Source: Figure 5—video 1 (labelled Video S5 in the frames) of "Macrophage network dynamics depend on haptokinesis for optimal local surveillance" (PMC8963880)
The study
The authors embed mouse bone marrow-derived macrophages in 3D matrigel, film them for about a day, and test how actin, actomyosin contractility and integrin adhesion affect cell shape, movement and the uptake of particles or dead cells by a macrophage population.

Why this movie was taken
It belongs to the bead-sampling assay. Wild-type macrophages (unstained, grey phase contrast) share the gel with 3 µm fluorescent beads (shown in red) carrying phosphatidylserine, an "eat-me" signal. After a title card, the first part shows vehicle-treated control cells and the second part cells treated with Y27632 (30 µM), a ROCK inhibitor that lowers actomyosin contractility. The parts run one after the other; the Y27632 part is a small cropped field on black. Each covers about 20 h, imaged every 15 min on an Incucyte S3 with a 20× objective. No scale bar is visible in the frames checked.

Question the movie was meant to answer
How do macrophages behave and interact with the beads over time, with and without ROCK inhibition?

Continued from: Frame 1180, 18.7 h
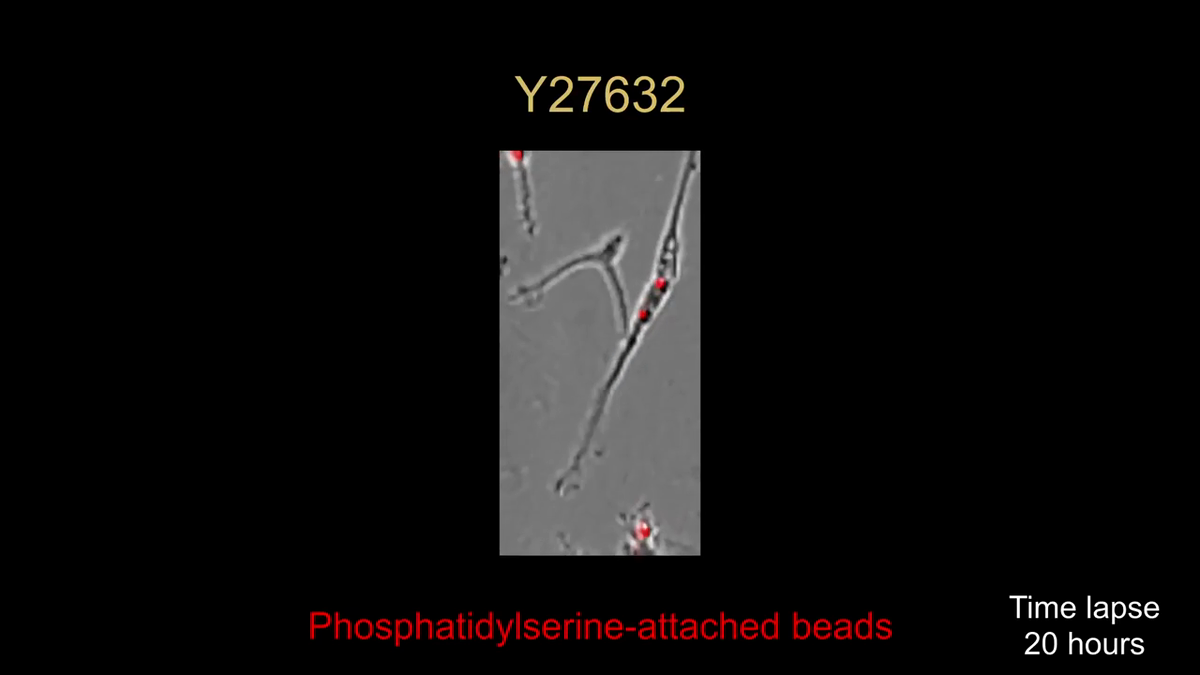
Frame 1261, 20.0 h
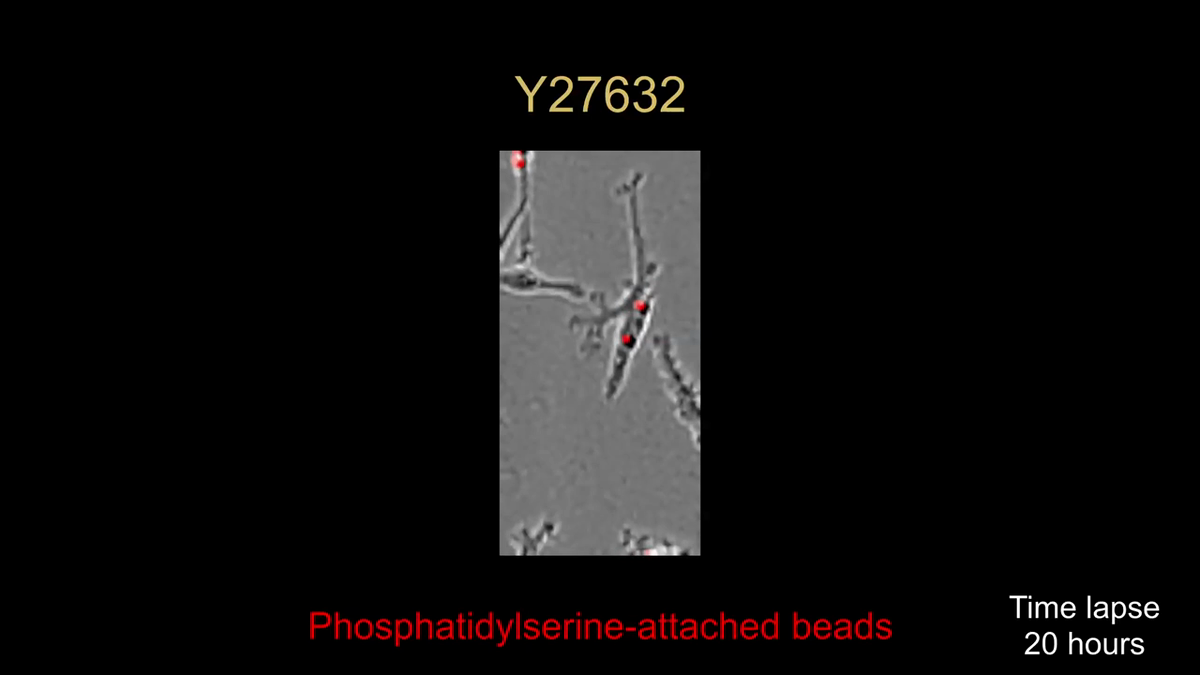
The Y27632 macrophages still extend, cross and withdraw long processes, so ROCK inhibition has not frozen their retraction. The small neighbour's process crosses the loaded cell's and grows on until its tip meets a branched process entering at the field edge. By the last moving image that process, roughly eleven bead widths long, is gone. A cell body in the same place, probably the same neighbour, now has only a short process ending almost tip to tip with the loaded cell's new arm. If so, the retraction took no more than one 15 min step. These meetings are brief, without visible bead transfer, and depth could mimic contact.

The loaded cell likewise pulls in the long processes at both ends of its body, regrows one, and extends a branched arm from beside its beads, which shift only a little and stay in the body, as engulfed cargo would. Residual myosin II or adhesion loss with actin disassembly could drive the withdrawals.

The third bead moves on to the field edge with the cell gripping it, which favours capture, with the bead drawn toward a body beyond the field.

The cells look unchanged after 19.4 h, probably a held final image. The faint line behind the shortened process fades meanwhile, so it may be video residue rather than a retraction fibre.

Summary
Macrophages in matrigel find immobile PS beads by combining body movement with protrusions. Label times come from frame numbers; each part spans about 20 h, so one labelled hour is about 2.6 h of recording. In the control (1.3–10.8 h), a polarised macrophage left the nearest bead, then collected two others in succession by about 5 h. A bead-loaded cell, possibly the same one, returned and took another by 9.1 h, carrying its cargo through repeated repolarisation and turning away after meeting a second loaded cell. It ended with two clear bead signals, and the bead nearest at the start was still free. With Y27632 (11.0–20.0 h), initially round, many-branched cells grew long forked processes. By 13.6 h one bead had moved along a process onto a stationary body; by 16.1 h the body had advanced about four bead widths to a second, and both beads then travelled with it. Near the end a process at the field edge drew the third bead toward another cell. Processes still withdrew up to about 19.4 h. Actin assembly probably drives outreach in both conditions, with myosin II aiding retraction and movement; neither protein was imaged. Sustained co-movement favours internalisation over surface binding but does not prove it.

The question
Partly answered. Control macrophages reached beads mainly by roaming (4.0–9.1 h), although they probed with branches throughout. Y27632-treated macrophages reached farther: one drew a bead in while its body stayed put (11.0–13.6 h), another pulled one to the field edge (18.6–19.0 h), and long processes are still present at 20.0 h. ROCK inhibition therefore did not prevent bead capture, but it did not stop translocation either (14.4–18.7 h), so the two strategies overlap. In other work, dendritic cells in matrigel also migrate independently of ROCK (PMC5936769). The movie cannot say which strategy is more efficient: each condition is one small field, with different starting cell shapes and bead spacing, cells entering and leaving, and no depth information. Capture counts, cell tracks and replicate fields would be needed.

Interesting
1. A control macrophage appeared to touch or overlap the nearest bead (1.4–4.0 h), yet that bead stayed free to the end. With Y27632, the third bead was likewise touched by one cell and cupped by another process (15.1–16.1 h) before a later grip moved it. PS contact may need a threshold of ligand or adhesion before engulfment. Low confidence, because depth could mimic contact; 3D confocal imaging with a membrane dye and graded PS density would test it.

2. Despite ROCK inhibition, a bead moved inward about three bead widths along a process in roughly 1.25 h of recording (12.3–12.8 h). Rearward actin flow could pull cargo with little myosin II activity. The movement is fairly certain, the mechanism is not, nor which of two cells' processes pulled; LifeAct imaging at intervals of seconds, with blebbistatin or Arp2/3 inhibition and phospho-myosin measurement, would separate these.

3. Macrophages that met often turned away or withdrew without visible bead transfer, both in the control (9.0–9.1 h) and around the loaded Y27632 cell (15.5–19.4 h). Contact repulsion might spread sampling territories. Low confidence, since all processes turn over; differently labelled cells imaged in 3D could show whether withdrawal after contact exceeds the spontaneous rate, and whether beads are ever exchanged.

